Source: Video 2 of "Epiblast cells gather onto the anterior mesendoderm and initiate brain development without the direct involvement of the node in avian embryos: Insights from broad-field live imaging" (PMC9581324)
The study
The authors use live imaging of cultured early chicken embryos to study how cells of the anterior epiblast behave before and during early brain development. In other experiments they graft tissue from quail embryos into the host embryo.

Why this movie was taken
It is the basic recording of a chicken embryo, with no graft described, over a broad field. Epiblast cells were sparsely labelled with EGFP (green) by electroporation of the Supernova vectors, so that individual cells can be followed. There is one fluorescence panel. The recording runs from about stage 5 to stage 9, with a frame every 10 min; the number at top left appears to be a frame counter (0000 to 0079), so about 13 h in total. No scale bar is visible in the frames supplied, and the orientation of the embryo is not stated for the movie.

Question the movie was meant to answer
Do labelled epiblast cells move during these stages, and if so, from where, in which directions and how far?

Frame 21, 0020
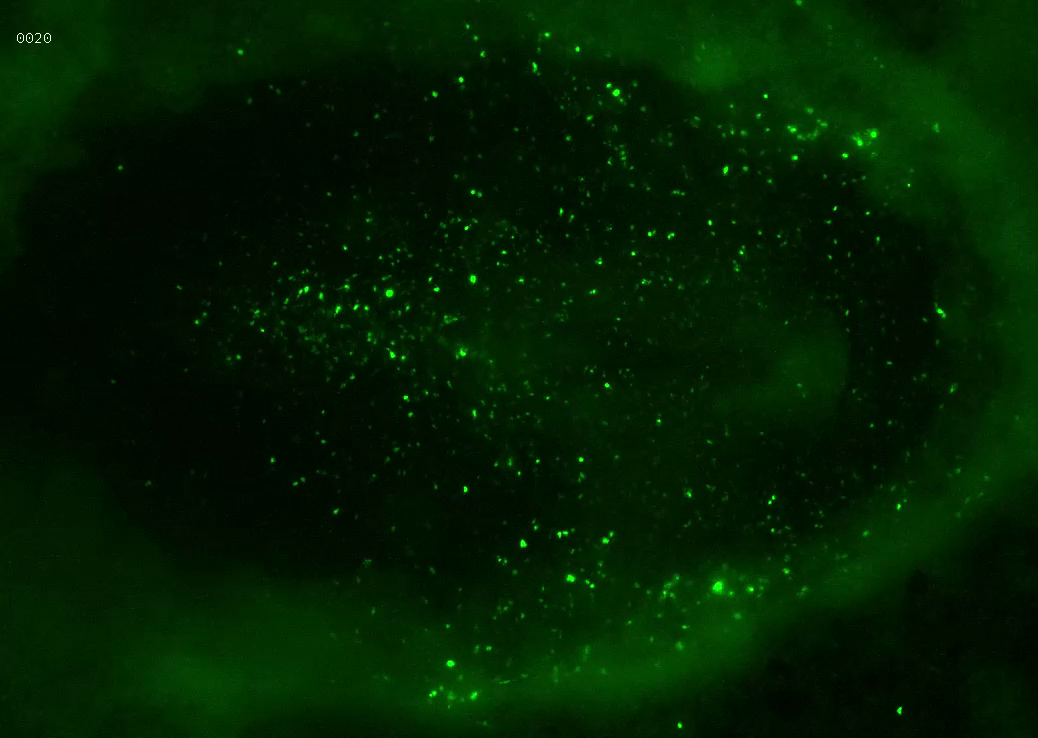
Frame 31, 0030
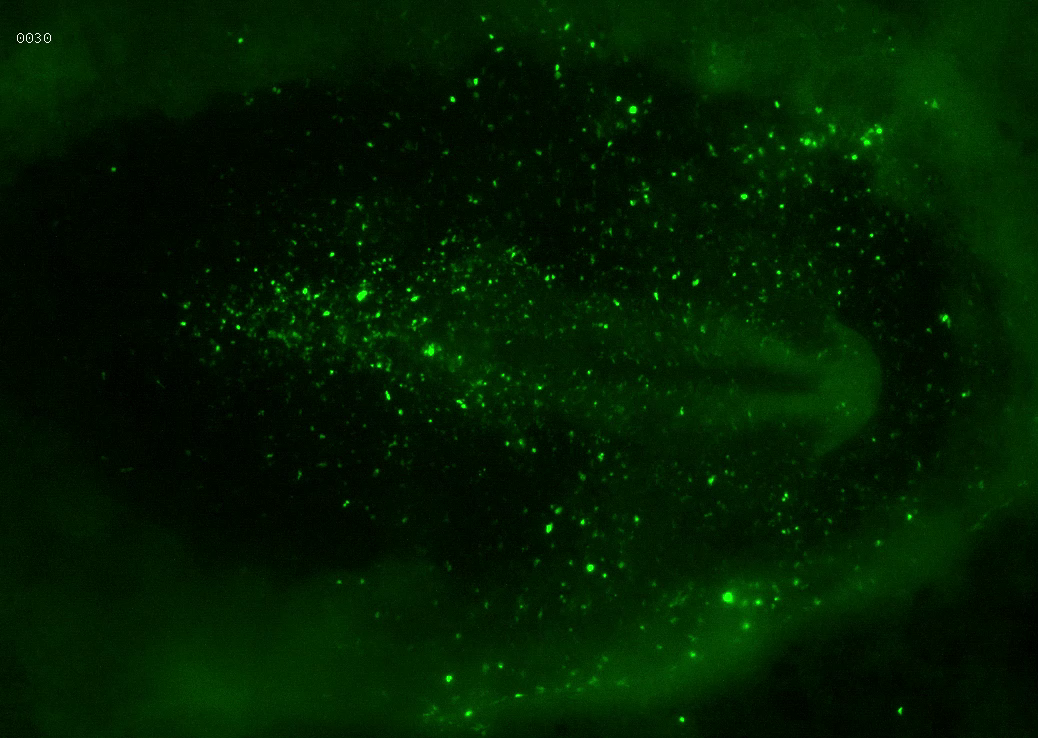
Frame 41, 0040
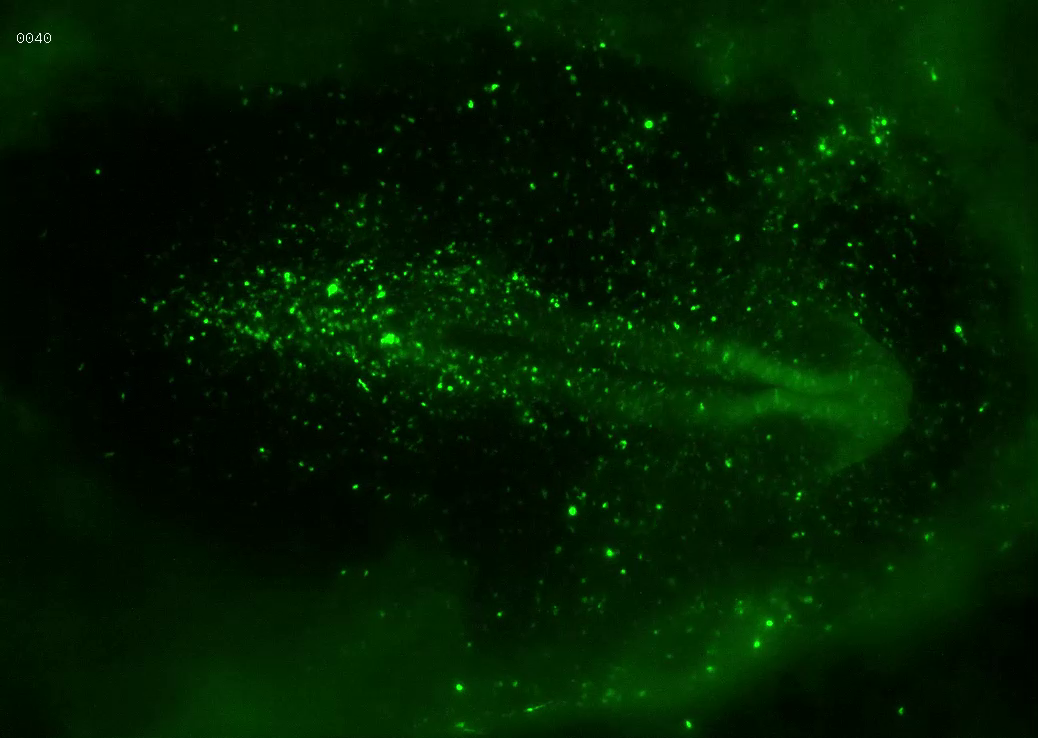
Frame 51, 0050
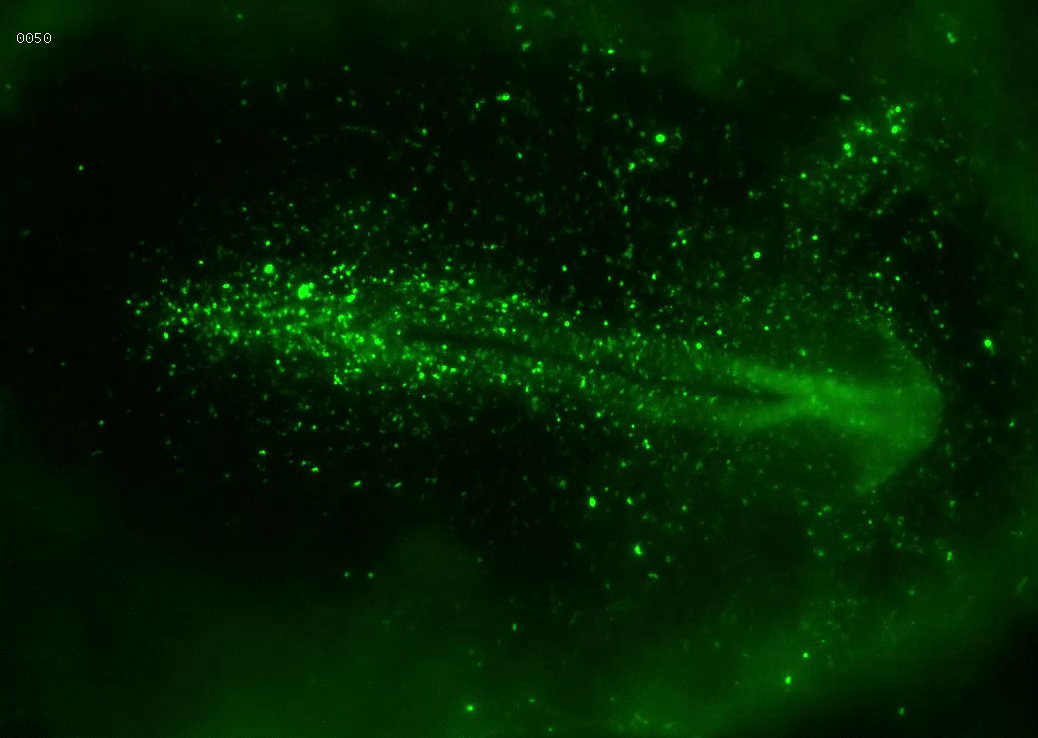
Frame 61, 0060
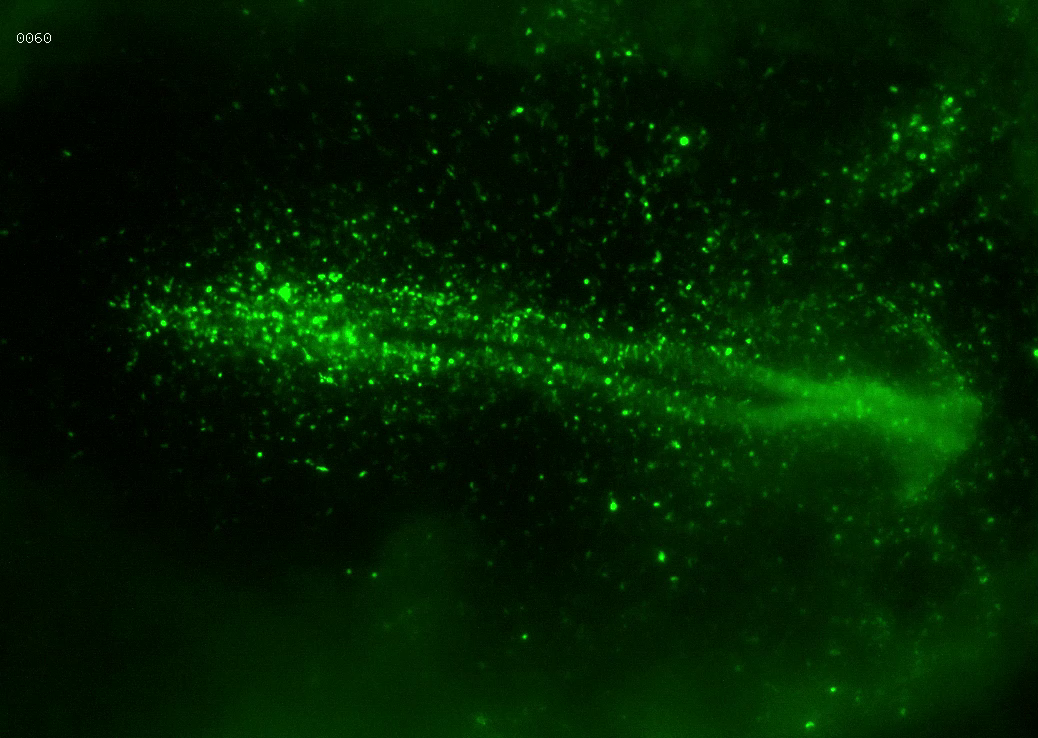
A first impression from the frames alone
Anterior ectoderm and margin switch together from near-rest to fast forward motion around frames 39-43, while the head tip keeps a steady pace. Seen: a bright cell ahead of the head barely advances until about frame 39. It then moves several times faster and keeps pace with the head tip, while the tip's own speed changes little (rough contact-sheet reading). The gap between cell and tip shrinks, stops shrinking at about frame 41, then holds or slightly reopens. The anterior marginal cluster, far from the tip, also speeds up at about this time. Inference: a tip simply pushing on the ectoderm would not explain the distant margin speeding up too. A sheet-wide change is more likely, such as onset of membrane expansion or relaxed anterior tension. It coincides with fold apposition and with the fading of head-level convergence, so part of the apparent end of convergence could be outward stretch cancelling inward flow.

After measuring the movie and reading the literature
Tissue ahead of chick head gradually speeds forward
In one cultured chick embryo the tissue in front of the head gains forward speed gradually and its front-left edge gains it later and more abruptly, together with the embryo's trunk; three other embryos do not show this and the cause was not tested.

First, the limits: the pattern was found in 1 of 4 embryos, no force was measured, the blastoderm edge was not tracked, and a whole-sheet switch is contradicted by the counts.

What is seen is a real gain in forward speed at the front of this embryo. Every unselected track spanning both windows gained more than 1 px per 10 min frame ahead of the head (5 of 5), in the left anterior cluster (11 of 11), between them (12 of 12) and on the right anterior side (10 of 10). A speck outside the embryo shows no step, so the stage did not move.

The tissues do not start together. Pre-head tissue reaches a fifth of its gain about frame 41 and the cluster about frame 47, 4-11 frames apart by bootstrap; at half-rise they can no longer be separated. The bright pre-head cell ramps for about 20 frames rather than stepping. Cluster cells change more sharply, near frame 48, later than the reader's 39-43.

Nor is the change sheet-wide. Upper lateral, upper opaca and low-left opaca tissue gave 0 of 44 such gains, and the far posterior 1 of 5. This also corrects an earlier reading of mine: the embryo does not shift as a whole. The trunk does gain (33 of 36), at about the same time as the cluster, and node/posterior cells mostly move backwards more slowly (85 of 114), which may be slowing regression.

The head tip is nearly steady in the lab frame, but relative to the trunk it slows from about 2.6 to 1.5 px/frame while pre-head tissue rises to about 2. The gap is smallest about frame 45-48. Convergence had nearly halved before the lateral margins began to separate, and strain ahead of the head rises without a jump, so outward stretch is not needed to explain its end.

Asymmetric anterior expansion or local loosening, carrying the axis forward, fits moderately. Head contact could explain the pre-head ramp, and a culture slip could explain part of the axial gain.

Movies 1, 5 and 6 do not repeat it, though two carry grafts and one is brightfield. The source plots these trajectories in Fig. 2 and precursor positions in Fig. 3; no onset was found in the passages read. Its parent study fixes the node. Edge-cell pulling is known at earlier stages. What remains new is the timing in one embryo: low interest.

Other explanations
1) Advancing head tip pushes or gathers pre-head ectoderm (about 30%, pre-head ramp only). For: ramp begins while the gap closes, and slow midline cells are reached by the tip. Against: does not by itself explain the later cluster change, faster than the tip (about 5 against 3.9 px/frame).
2) Forward slip of the embryo on its support, a culture effect, plus slowing posterior regression (about 20%). For: trunk and node/posterior gain +1.9 and +1.5 px/frame; Movie 6 has a late forward shift of trunk and posterior (f81-104). Against: not a rigid shift, because far posterior and low-left opaca go the other way (-0.7, -0.5) and upper lateral is unchanged. The posterior gain may simply be slower regression.
3) Coordinated sheet-wide expansion or tension release, the reader's idea (about 5%). Against: no gain in 4 peripheral regions (1 of 49 tracks >1), unequal onsets, no strain step, no repeat.
4) Stage drift or timing artefact (about 2%).
Stretch hiding continuing convergence: mostly not supported. Inner convergence falls from 5.1 to 2.7 px/frame by f39-44, before lateral margins separate (+0.18 then -1.84 at f45-50). Later widening may add a little.

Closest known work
Nearest: PMC9017232 (opened, passages), the parent study of the same embryo and tracks: convergence at 70-110 um/h, axial-zone migration slowing after st. 6; node-fixed frame, no anterior-margin timing in passages read. What is left as new is only the timing of anterior acceleration in one embryo. PMC12137940 (opened, passages): crawling edge cells pull extraembryonic and embryonic tissue radially at nearly constant rates; earlier stages, no late acceleration in passages read. PMC10241863 (opened, passages): vitelline membrane tension falls over 48 h and affects expansion and body convergence; not tied to this moment. PMC3960272 (opened, passages): proamnion and head sinking, later stages. PMC9490332 (not opened, abstract): edge cells drive blastoderm expansion.

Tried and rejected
Whole-embryo shift, which my first draft claimed: rejected by unselected tracks. Front-to-back relay from cluster to trunk: not shown; the axial ordering (Spearman -0.46) used only accelerating tracks. Stage drift: rejected. Frame-interval change: rejected. Step for pre-head: rejected for a ramp. Single onset: rejected at 20% rise, not separable at 50%. Movie 6: pre-head -1.0 to +0.8 px/frame over f25-96, then +2.1 shared with trunk (+2.6) and posterior; relative to trunk it falls. Movie 5: x motion 10 to 5 px per 25 min, slowing. Movie 1: 14 to 0, decelerating; anterolateral dark-spot tracking there was contaminated by fixed dirt and unused. Strain-rate step: not found.

